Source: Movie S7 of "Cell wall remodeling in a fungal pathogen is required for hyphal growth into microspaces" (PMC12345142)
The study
The authors grow the plant pathogen Fusarium oxysporum in a PDMS microfluidic device and test a panel of isogenic gene deletion mutants for growth into and through very narrow channels (measured width about 1.4 µm; wild-type hyphae average about 4.3 µm wide).

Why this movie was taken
It shows two mutants of the panel, tsc2Δ (lacks a GTPase-activating protein that represses TORC1) and ck1Δ (lacks a casein kinase acting downstream of TORC1), labelled "tsc2D" and "ck1D". They appear one after the other, not side by side; the clock probably restarts at the change. Each view has three channels; microconidia are trapped in front of the narrow parts, on the left, and wider spaces lie on the right. Transmitted-light greyscale, apparently without a fluorescent marker; 20× objective, liquid medium (PDB), 25°C. Imaged every 20 min for about 24 h; clock in h:min. Scale bar 20 µm.

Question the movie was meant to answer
How do hyphae of each mutant grow before, inside and beyond the narrow channels, and what do they look like there?

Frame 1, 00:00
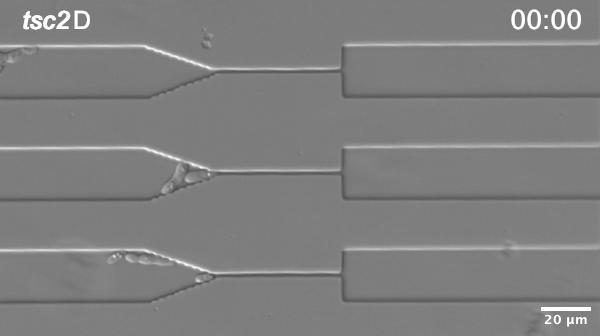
These are microconidia of the tsc2Δ mutant, small asexual spores that germinate in nutrient medium by swelling, choosing a site of polarity and sending out a germ tube. The tube becomes a hypha that grows only at its tip: vesicles carry membrane and wall-building enzymes to the apex, often gathered by a Spitzenkörper, while turgor stretches the soft new wall. A wild-type hypha, about 4.3 µm wide, must narrow to roughly a third of that to enter the 1.4 µm channel, so the tip has to remodel its shape while keeping polarity and wall integrity, then re-establish its normal width beyond. In other organisms, Tsc2 restrains TORC1, which couples nutrients to growth; its loss should leave TORC1 overactive. The experiment asks whether that disturbs growth under confinement, and later what losing Ck1, downstream of TORC1, does.

At present the spores are at or near the start of germination. A few oval to elongated cells are wedged at the middle constriction, one sits at the mouth of the lower with a row of others behind it along the wall, and the upper channel's cells lie well upstream. The row in the lower channel tapers toward the constriction, so its front cell is probably already a young germ tube. No hypha occupies the narrow channels or the wider spaces beyond, so any hypha appearing there later should have grown in.

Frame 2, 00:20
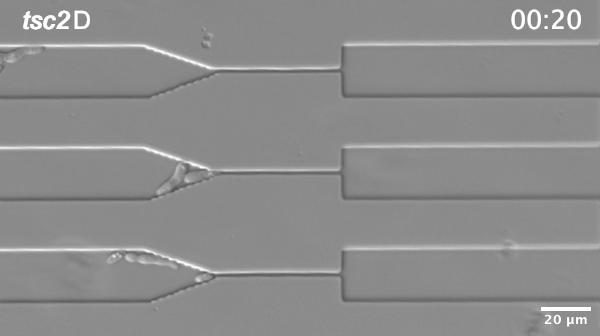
The tsc2Δ spores are germinating: at least four cells have established polarity and are extending at one end. In the middle channel, the spore at the mouth has already pushed a thin tip about 3 µm into the constriction, so narrowing to fit can begin at the very start of outgrowth, without a free hypha forming first. In the lower channel, the narrow end of the row has lengthened by roughly 2 to 3 µm along the sloping wall toward the constriction, and the foremost cell in the upper channel has extended by about as much. Both taper toward the moving end, as expected if new wall is added at the apex.

The larger cell in the middle channel has grown about 2 µm backward, away from the constriction, so germination sites here do not all face the narrow opening. Its contents look smoother, perhaps from mobilised reserves or vacuole rearrangement, though focus could contribute. The spore at the lower mouth shows no clear growth. Loss of Tsc2 therefore does not prevent early outgrowth.

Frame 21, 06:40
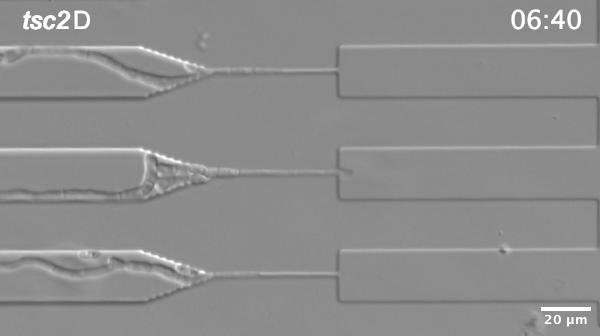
The tsc2Δ tips have narrowed enough to enter all three constrictions while staying polarised, but confinement does not affect them equally. In the middle channel the hypha crossed roughly 50 µm at a steady 9 to 10 µm per hour, began to emerge by about 06:00, and by 06:40 a thin tip protrudes 5 to 6 µm beyond the exit. That is close to the average of its unconfined neighbour growing backward, so this tip pays no obvious speed penalty.

The upper hypha accelerated from about 9 to 24 µm per hour on its way to the constriction, probably as a longer tube supplied more vesicles to its apex. It then shot about 30 µm into the channel between 04:00 and 05:00 and stalled, advancing no more than 2 µm by 06:40. A fast apex may outrun its ability to keep its vesicles focused in so narrow a tube, although a local obstacle is also possible. The lower hypha entered at about 05:40 and is some 20 µm in, moving at about 16 µm per hour.

In the lower channel, a second tube grew backward from the row, and unconfined hyphae remain about 4 µm wide, with cross-lines that are probably septa. Overactive TORC1, if present, does not block entry or transit.

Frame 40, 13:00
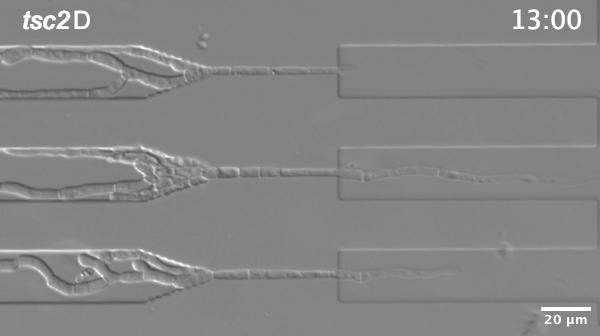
All three tsc2Δ hyphae have now crossed, and their tips regain speed and width in the open. The upper one, at 24 µm per hour before entry, resumed after its stall at only about 4 µm per hour and emerged around 12:40, so its transit took over 8 h, against under 6 h for the middle hypha and about 4 h for the lower. In other work, almost all Fusarium oxysporum hyphae kept their growth rate through similarly narrow channels (PMC8092280), so this slowing is probably a weakness of one apex or of the mutant. The middle tip gained only about 4 µm in its first hour out, then averaged about 20 µm per hour until 11:40. The lower one emerged by 09:40, crept at about 8 µm per hour, then gained over 20 µm in the last hour. The delay after exit may be the time needed to rebuild a full-sized apex.

One older compartment inside the middle constriction has thickened by roughly 40%, others much less, probably because turgor pushes back the elastic PDMS, and cross-lines suggest septa form there. A short lateral tube has just appeared beside the middle exit, probably a branch. Behind the constrictions, hyphae also branch and grow backward, one along the middle channel's wall at about 10 to 14 µm per hour, so the colony keeps several apices supplied at once.

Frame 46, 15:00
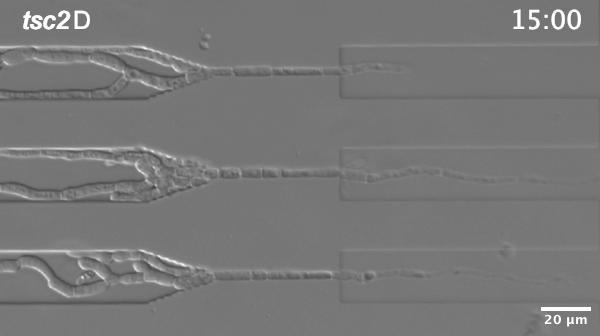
The tsc2Δ hyphae are now mainly exploring the open space. Unlike its neighbours, the upper tip left its channel fairly fast and then slowed: it gained about 13 µm in the hour to 14:00 and about 9 µm in the next. A limited supply of cytoplasm through the constriction, or a poorly organised apex, could explain the loss of pace. The lower hypha held about 22 to 25 µm per hour, so its late acceleration lasted, and the middle tip has grown out of view.

Recovery of width is less certain than I said: the stretches nearest the exits are broad, but the far ends look thin and faint. Contrast is falling across the whole exit side, so part of this is optical. A dense, rounded body has appeared in the lower hypha about 11 µm past its exit, next to a septum-like line, perhaps a vacuole or other contents.

The short tube beside the middle exit has kept its length of a few micrometres but is now a clear walled outline, and a faint second outline is appearing on the opposite side. These look like lateral branches starting just beyond the constriction. Behind the constrictions, older segments barely change while a branch in the lower channel probably creeps backward along the wall, as expected when growth is confined to apices.

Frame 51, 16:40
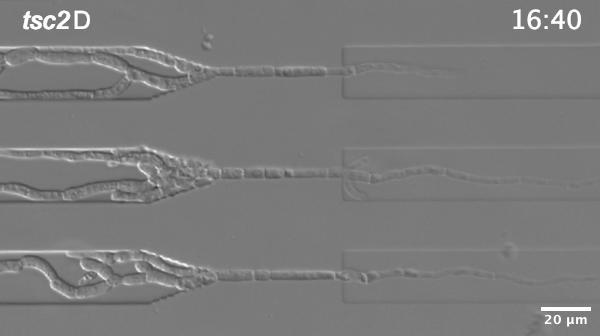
The upper tsc2Δ tip has come out of its slow phase. It crept at about 8 to 9 µm per hour until 16:00, slightly slower than in its previous hour, then advanced at roughly 17 µm per hour. Recovery after exit is therefore uneven, fitting an apex whose vesicle supply fluctuates before fast growth resumes, though this movie cannot show vesicles. A cross-line, probably a septum, now lies inside this channel about 6 µm before the exit, and a second about 5 µm past it, fencing off a compartment at the exit itself. In other filamentous ascomycetes septal pores let cytoplasm pass, so septation need not starve the tip.

The lower tip has grown out of view. Dense bodies near its exit shift and change number between times, favouring vacuoles or other contents over a fixed swelling.

Two lateral branches now flank the middle exit. The first keeps the outline it had at 15:00, while the opposite one has extended since about 15:20 and curves back along the end wall. Their paired walls and rounded ends identify them as hyphae. The lower backward branch has stalled, so my earlier "creeps" was probably wrong.

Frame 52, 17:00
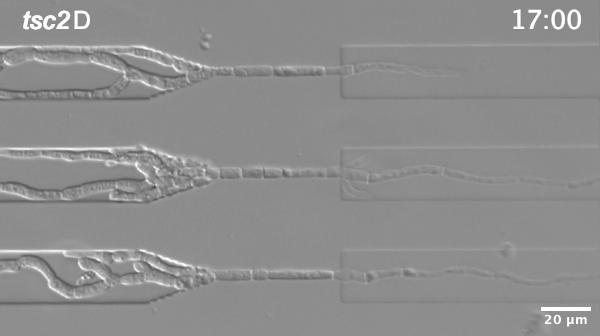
Little changed in the tsc2Δ colony over these 20 min. Behind the constrictions the branches keep their shapes and lengths, and the septum-like lines inside the channels hold their positions once a field shift of under 1 µm is allowed for. Growth thus still appears limited to apices, and the branch along the lower channel's wall remains stalled.

The upper hypha's visible end has advanced only about 2 to 3 µm, against nearly 6 µm expected at its recent pace. Its tip is faint, so this may underestimate growth, but sustained recovery after exit is less certain than I said. Supply to the apex may still fluctuate.

In the lower hypha, a dense body about 26 µm past the exit is now more distinct, and the contrast nearer the exit has changed again, consistent with vacuoles or other contents rearranging. The branches flanking the middle exit look fainter as the field brightens but keep their outlines and have not visibly lengthened in this short interval.

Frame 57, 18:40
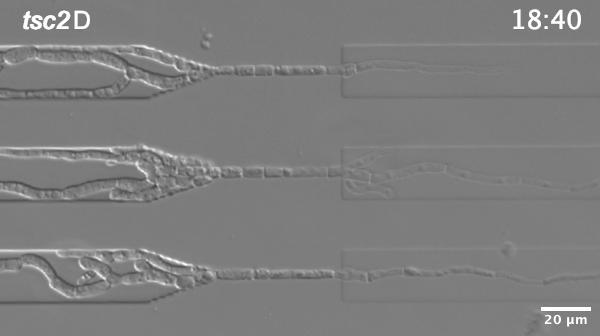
The tsc2Δ colony is now adding growing apices beyond the constriction. The two branches beside the middle exit have each lengthened by roughly 10 µm since 16:40, one along each side of the parent hypha, as walled tubes with rounded or tapering ends. They arise close to the exit, just behind a septum-like line, and could let the colony occupy the space the leading tip has already passed, though their exact origins are unresolved.

The upper tip keeps extending at about 9 to 10 µm per hour, so the earlier 17 µm per hour was not sustained. It remains faint, and limited apical supply is one possible reason for the slow pace.

Behind it, a new cross-line has split a roughly 16 µm compartment inside the upper channel by 17:40, and persists. Septation thus probably continues under confinement without stopping tip growth. The lower channel's wall branch has probably crept 2 to 3 µm, so "stalled" was too strong.

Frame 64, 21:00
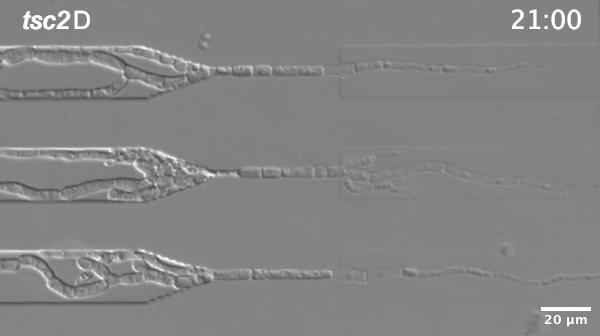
The tsc2Δ hyphae are now losing individual compartments at the constrictions while growth continues beyond them. In the middle channel, the first compartment narrows between 19:40 and 20:20 to roughly 60% of its apparent width, and spores at the mouth shrink, while compartments beyond the next septum stay broad. This probably reflects local turgor loss, letting the elastic PDMS recoil, and supports turgor as the cause of the earlier thickening.

In the upper and lower channels, compartments at the exit look pale between sharp septum-like boundaries. They may have emptied or become highly vacuolate, but contrast is falling everywhere around the exits, so paleness alone is weak evidence of damage. In ascomycetes, Woronin bodies plug septal pores after wounding (PMC5745230); similar sealing could protect the neighbours here. A new cross-line also appears in the middle channel by about 21:00, so intact compartments still septate.

The middle exit branches lengthen by roughly 5 to 10 µm, and the faint upper tip gains about 23 µm, holding close to 10 µm per hour. Growth beyond the exits probably no longer needs open continuity with the spores, as in Aspergillus niger, where apical compartments can sustain their own growth (PMC5519613), so my emphasis on supply through the constriction may be overstated.

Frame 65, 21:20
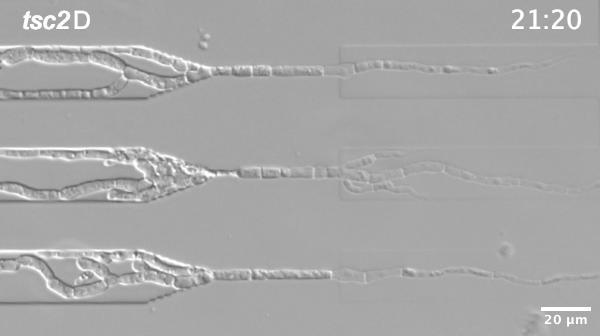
The *tsc2Δ* colony changed little in these 20 min, and what growth there is remains at apices beyond the constrictions. The upper hypha's visible end lies about 6 to 7 µm further on. That exceeds its recent pace, but the tip is so faint that part of the gain may be better visibility as the whole field brightens. The lower branch beside the middle exit has extended by about 5 µm, and its opposite partner has barely moved.

The damaged middle compartment neither recovers nor spreads its condition: it stays narrow, and its neighbours keep their width and contents. The upper and lower exit compartments also stay pale. Stable boundaries fit septa sealed on the healthy side, although sealing itself cannot be seen here.

In the middle hypha, a cross-line about 26 µm past the exit, faint at 21:00, is now sharp and probably a maturing septum, so older parts of the exploring hypha keep partitioning. Behind the constrictions, hyphae hold their lengths. Lines and granules there also look sharper, but together with the brightness change, so I would not read those as new septation.

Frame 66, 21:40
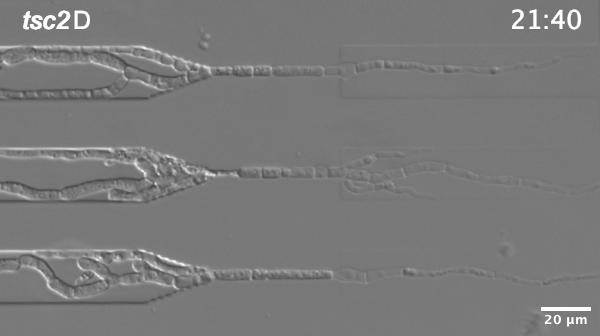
The *tsc2Δ* colony is still growing only at apices beyond the constrictions. The upper hypha's faint end lies roughly 4 to 5 µm further on, again above its average of about 10 µm per hour. Because the tip stays ahead even though the field has darkened again, the gain at 21:20 was probably mostly real growth. Beside the middle exit, the lower branch has extended by about 3 µm. Its opposite partner, nearly still before, can now be traced some 10 µm further along the wall, although part of that may be earlier growth too faint to see.

The septum-like line past the middle exit persists, which supports reading it as real. Behind the constrictions, hyphae and branches keep their lengths, and their lines look softer again, which supports reading the earlier sharpness there as a brightness effect. The first middle compartment stays narrow and the exit compartments stay pale, with intact-looking neighbours. Continued extension beyond them suggests that the distal segments hold their own turgor and can supply their tips, probably using nutrients taken up locally.

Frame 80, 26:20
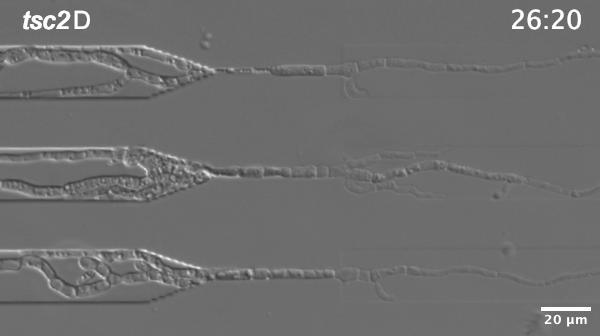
The *tsc2Δ* colony is losing older compartments while it renews growth elsewhere, so my view that the damage was not spreading no longer holds. Inside the upper channel, the first compartment shrinks by 23:00 and the next two collapse by 23:20, while the fourth stays broad beyond a septum-like boundary. In that same frame the hypha beyond also looks beaded, then recovers its even contents by 23:40, as if the rupture briefly disturbed the neighbours before the septum sealed; other channels show no such change. By 25:40 the backward hypha along that channel's far wall has also shrunk, its remaining contents clumped. Turgor loss, perhaps from ageing or autolysis, would explain both.

A branch emerges at the upper exit by about 22:20, before the collapse, reaches the wall within 20 to 40 min, then barely lengthens; another appears past the lower exit by 24:00. They seem to arise from pale compartments, which were therefore probably vacuolated but alive, rather than emptied.

At the middle mouth, granular cells fill the space between hyphae, and the narrowed first compartment looks broader by 25:00 to 26:20. A hypha regrowing through or beside it is possible; recovered turgor is an alternative. The upper tip leaves view around 22:00 to 22:20. A short side outgrowth with a rounded end on the middle hypha may be a branch or conidium-forming cell.

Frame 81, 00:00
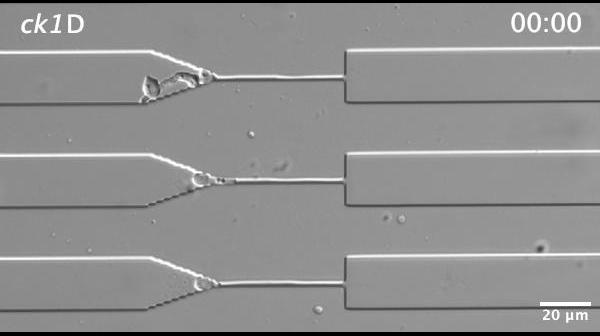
The movie now restarts with a different strain, *ck1Δ*, so this is a new starting point and not a continuation of the *tsc2Δ* colony. Its microconidia appear to be at or near the start of germination. A rounded cell about 6 µm across sits at the mouth of the middle and lower constrictions, and a smaller one at the upper. Such roundness could reflect the swelling that precedes polarity, or simply this mutant's spore shape.

Behind the upper cell lies an irregular, curved body about 20 µm long, possibly a clump of spores, a germling or a collapsed cell. In the middle channel, small granular objects and a smooth stretch beyond them occupy the first 8 to 10 µm, most likely a young germ tube that has already entered. The rest of the narrow channels and the spaces beyond look empty.

In Fusarium oxysporum, *ck1Δ* mutants show reduced hyphal growth, overactive plasma membrane proton pumping and a failure to penetrate cellophane (PMC9786551), so losing Ck1 could impair germ-tube extension or growth through a tight space. Fewer cells here than in *tsc2Δ* probably reflect loading.

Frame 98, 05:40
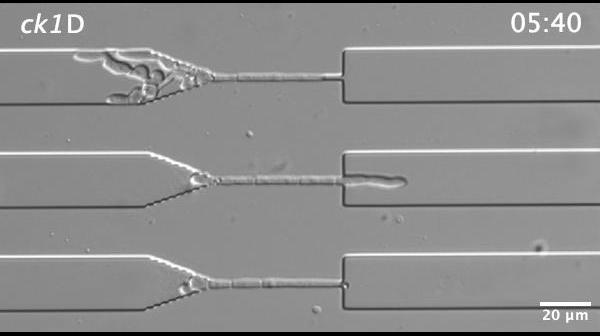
The *ck1Δ* spores have germinated, and all three channels now hold polarised hyphae, so losing Ck1 does not block narrowing or transit. The middle tip accelerated from about 9 to nearly 19 µm per hour, emerged by 04:20 and now extends roughly 25 µm beyond the exit. It kept about 15 µm per hour, without the slow start of the *tsc2Δ* middle and lower tips, and is already 4 to 5 µm wide, so its apex probably rebuilds quickly. The lower tip is just emerging and the upper is about 8 µm short, both having accelerated.

Septum-like lines, roughly 12 to 18 µm apart, divide the middle and lower confined hyphae, which look thicker than 1.4 µm, fitting turgor pushing back the PDMS.

Behind the upper constriction, germlings first bulged as rounded lobes, then elongated backward as blunt, knobbly hyphae. Early growth was thus weakly polarised there. A germling trapped at a mouth in the companion wild-type movie also forms round lobes, so crowding or blocked growth explains this at least as well as loss of Ck1. The irregular body therefore included living cells.

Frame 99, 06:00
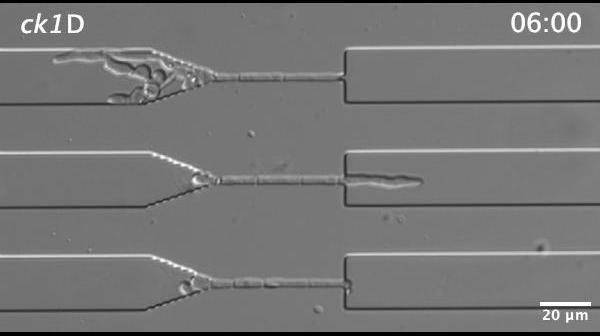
The *ck1Δ* hyphae keep extending at their tips, but the lower one suggests that exit is not always smooth. Having just emerged, its apex gains only about 1 µm once a small field shift is allowed for, and looks broader against the exit wall, as if it widens before resuming directed growth. The quick restart I inferred from the middle hypha may therefore not hold for every *ck1Δ* tip, though one interval is little to judge by.

The middle tip adds about 6 µm, near 18 µm per hour, and becomes more tapered, consistent with wall addition focused at its apex. The upper tip gains roughly 6 to 7 µm inside its channel and reaches the exit, so confinement is not visibly slowing it. Behind it, a cross-line, probably a new septum, appears about 18 µm beyond the previous one.

Upstream, one backward hypha gains 8 to 9 µm and narrows toward its end, while nearby knobbly germlings barely change. Weak early polarity there has thus given way to fast extension in at least one apex.

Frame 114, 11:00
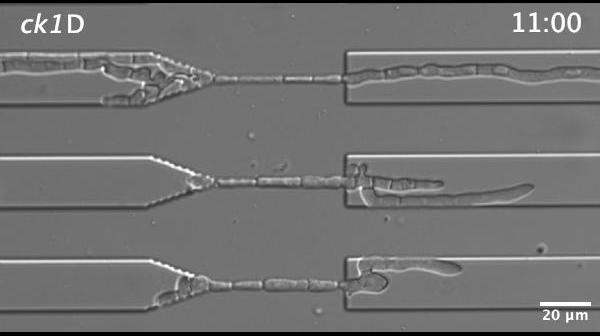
The *ck1Δ* hyphae now replace failing apices with new ones. The middle tip slows from about 15 to 5 µm per hour after 06:00 and stops about 39 µm past the exit by 07:40. Two branches bulge from it near the exit at 06:40 to 07:00, so new polarity sites form while the old apex is still failing. The lower tip ends about 16 µm out by 07:20 and swells into a bulb roughly 8 µm wide by 08:40, as if wall addition spread over the whole apex; a branch leaves its flank at 09:00. One middle branch then accelerates from about 12 to over 30 µm per hour along the wall and the lower one to about 25, while the opposite middle branch stays a stub. The fast restart I credited to the middle apex at 05:40 was short-lived. Squeezed Neurospora crassa hyphae likewise swell after exit and resume as several branches, whereas almost all Fusarium oxysporum hyphae passed through unimpaired (PMC8092280). The upper tip never stalls, rising from about 17 to nearly 30 µm per hour before leaving view, so arrest is not inevitable without Ck1.

Inside the channels, distal middle and lower compartments bulge between septum-like lines from about 07:20 to 08:20, as expected if they hold high turgor. Other compartments look thinner from 08:40, but a focus change alters all three channels in that frame, so turgor loss cannot be inferred. Behind the lower constriction, a short lobed outgrowth forms and stops.

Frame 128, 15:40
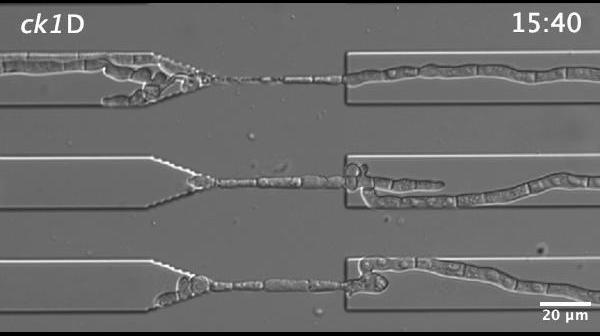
The *ck1Δ* replacement branches have become the fast leading hyphae, so the mutant's arrests were failures of particular apices. The middle one advances at about 45 µm per hour from 11:00 to 11:20 and is out of view by 11:40; the lower one accelerates from about 35 to nearly 50 µm per hour by 12:20 and follows by 12:40. Behind them the hyphae mature: round vacuoles appear and enlarge, and by 13:20 septa divide the middle branch into compartments about 11 to 23 µm long. Vacuole expansion probably fills older segments while cytoplasm moves forward; their later granular look may reflect ageing or stored reserves.

The abandoned tips do not restart. The middle one stays at the same length and the lower bulb only becomes more granular, while the middle stub rounds up to 5 to 6 µm, as if it expands without a focused growth site.

In the upper channel, the first compartment collapses between 14:40 and 15:00 and the second between 15:00 and 15:40, each within minutes rather than hours, leaving beaded remnants that are probably dying. Those nearer the exit, and the hypha beyond, remain intact, supporting independence of the distal hypha, perhaps behind plugged septa.

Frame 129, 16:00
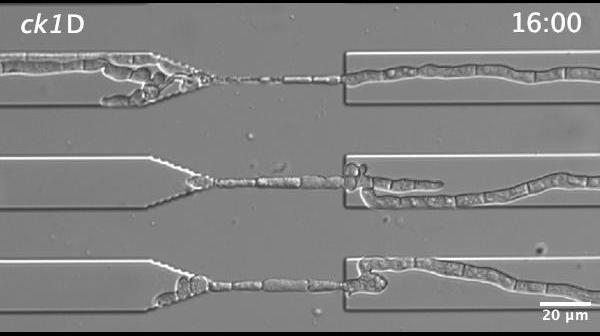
The *ck1Δ* hyphae now show internal rearrangement rather than growth. In the replacement branches past the middle and lower exits, septa hold their positions while vacuoles and granules shift within the compartments. In the lower branch, a compartment that held a small rounded vacuole now shows a longer outline, and in the middle branch a finely granular compartment shows larger, smoother patches. Vacuoles probably move, fuse or change shape here, so these compartments still look alive, although slight focus differences could contribute. This weakens my suggestion that their granular look reflects ageing. A faint cross-line in the middle branch looks sharper, but it was already present, so it is not clearly a new septum.

The abandoned middle tip and lower bulb remain arrested. The upper channel's beaded remnants spread no further toward the exit, and the distal hypha keeps its width and contents, fitting a stable boundary. The leading tips are out of view, so their growth cannot be judged.

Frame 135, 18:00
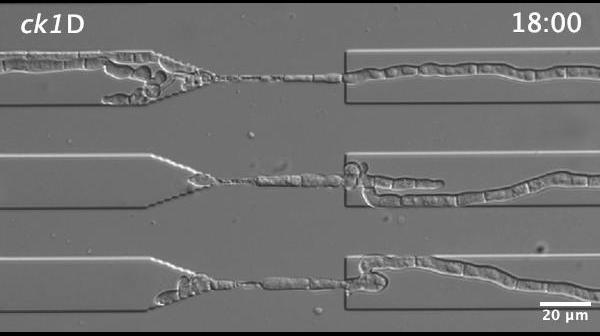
The *ck1Δ* colony keeps losing compartments from the spore side, one septum-bounded unit at a time in each channel, while the segments beyond stay full. In the middle channel, the granular first compartment shrinks between 16:00 and 16:40 and is a thin, beaded remnant by 18:00. The next two stay broad beyond a sharp boundary. In the lower channel, the second compartment collapses between 16:20 and 16:40, whereas the spore-side one keeps more of its width, so loss need not proceed strictly in order from the spore. Sudden turgor loss, with recoil of the PDMS, would explain such abrupt steps. Two separate hyphae failing almost together could be chance or a shared stress. Plugged septa probably protect the neighbours, though plugging is not visible.

The spore at the middle mouth looks collapsed, and germlings behind the upper constriction look more shrunken, although a focus change exaggerates their outlines. Beyond the exits, hyphae hold their widths and septa while vacuole-like contents shift, so they still look alive. The arrested tips do not restart.

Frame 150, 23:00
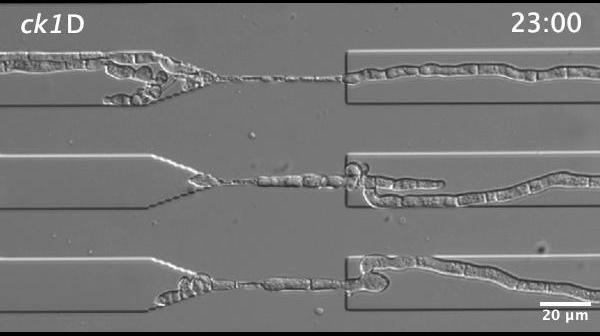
The *ck1Δ* colony keeps losing confined compartments while the hyphae beyond the exits survive. In the upper channel, the last broad stretch, roughly 24 µm next to the exit, thins more gradually between about 18:20 and 20:00, leaving a beaded strand along the whole constriction. The boundary I called stable at 16:00 was therefore only temporary. The hypha past the exit nevertheless keeps its width, septa and contents, so it probably holds turgor behind a sealed septum and no longer depends on the spores.

In the middle and lower channels, the distal compartments stay broad. The middle ones become lumpier, with extra indentations that could be new septa or contents pulling back from the wall.

Septation may continue without growth: the middle replacement branch gains a cross-line by 20:40, about 4 to 5 µm from an older septum, and it persists. Neighbouring contents turn more granular, fitting vacuole rearrangement, stored reserves or ageing. Behind the upper constriction, the backward hyphae also look more granular and somewhat shrunken. The arrested tips still do not restart.

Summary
Microconidia germinate into hyphae that extend at their tips, where new wall is added under turgor. In tsc2Δ, one tip had entered its channel by 00:20 and emerged by about 06:00. Another shot 30 µm into its channel by 05:00, stalled, then crawled at about 4 µm per hour and emerged around 12:40. Growth after exit was uneven. Branches grew backward behind the constrictions, and lateral branches appeared beside the middle exit from 13:00. From about 20:00, individual confined compartments collapsed while growth continued beyond them.

In ck1Δ, the middle hypha had emerged by 04:20. The middle and lower tips then arrested by 07:20–07:40, the lower swelling into a bulb by 08:40. Branches near the exits, the first starting before arrest was complete, replaced them and reached 45–50 µm per hour, while the upper tip never stalled. From 14:40, confined compartments collapsed into beaded remnants, along the whole upper channel by about 20:00, yet hyphae past the exits kept their width and septa. A septate hypha thus behaves as semi-independent units, probably isolated by sealed septa. Neither turgor nor sealing was measured.

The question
The movie answers this partly. Both mutants germinate, enter the narrow channels and emerge from all three. Before the constriction, tsc2Δ forms tubular, branching hyphae; some ck1Δ germlings are lobed and knobbly (06:00), but lobed germlings also occur in the companion wild-type movie. Inside, both are septate and thicken beyond the nominal channel width (tsc2Δ 16:40, ck1Δ 06:00), and one tsc2Δ tip stalls. Beyond, tsc2Δ hyphae are long and look faint or thin (21:40), partly because contrast on that side fades; ck1Δ hyphae are broad, with an arrested tip, a bulb and replacement branches (23:00). Neither gene is therefore strictly required for transit. With three channels per strain, no side-by-side wild type and no TORC1 readout, the movie cannot show whether speed or shape is abnormal, or why.

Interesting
1. Confined compartments fail stepwise while distal hyphae survive; no comparable collapse is evident in the three wild-type channels up to 22:40. Septal plugging may protect the rest, letting the hypha outlive its spore connection; in Aspergillus niger, apical compartments can sustain their own growth, and Woronin bodies help (PMC5519613). I am confident of the collapse, less so of death, plugging or a link to either gene. Viability dyes, a fluorescent Woronin body protein and laser puncture would test this.

2. Two of three ck1Δ apices arrest after exit, and lateral branches then overtake them, much as squeezed Neurospora crassa hyphae swell and rebranch (PMC8092280). Ck1 may help hold polarity at an apex after confinement. A wild-type tip also paused for about 3 h after exit, but without swelling, and the same apex resumed. The arrest is clear; its link to Ck1 is uncertain. Wild-type and complemented strains, in wide and narrow channels, with FM4-64 to label the Spitzenkörper and an actin marker, would test it.

3. Hyphae widen inside the channels, and the occupied space narrows again when compartments collapse. Turgor probably deforms the PDMS, so the channel acts as a crude pressure gauge. I am moderately sure. Stiffer PDMS should reduce the widening, and hyperosmotic medium should reverse it.

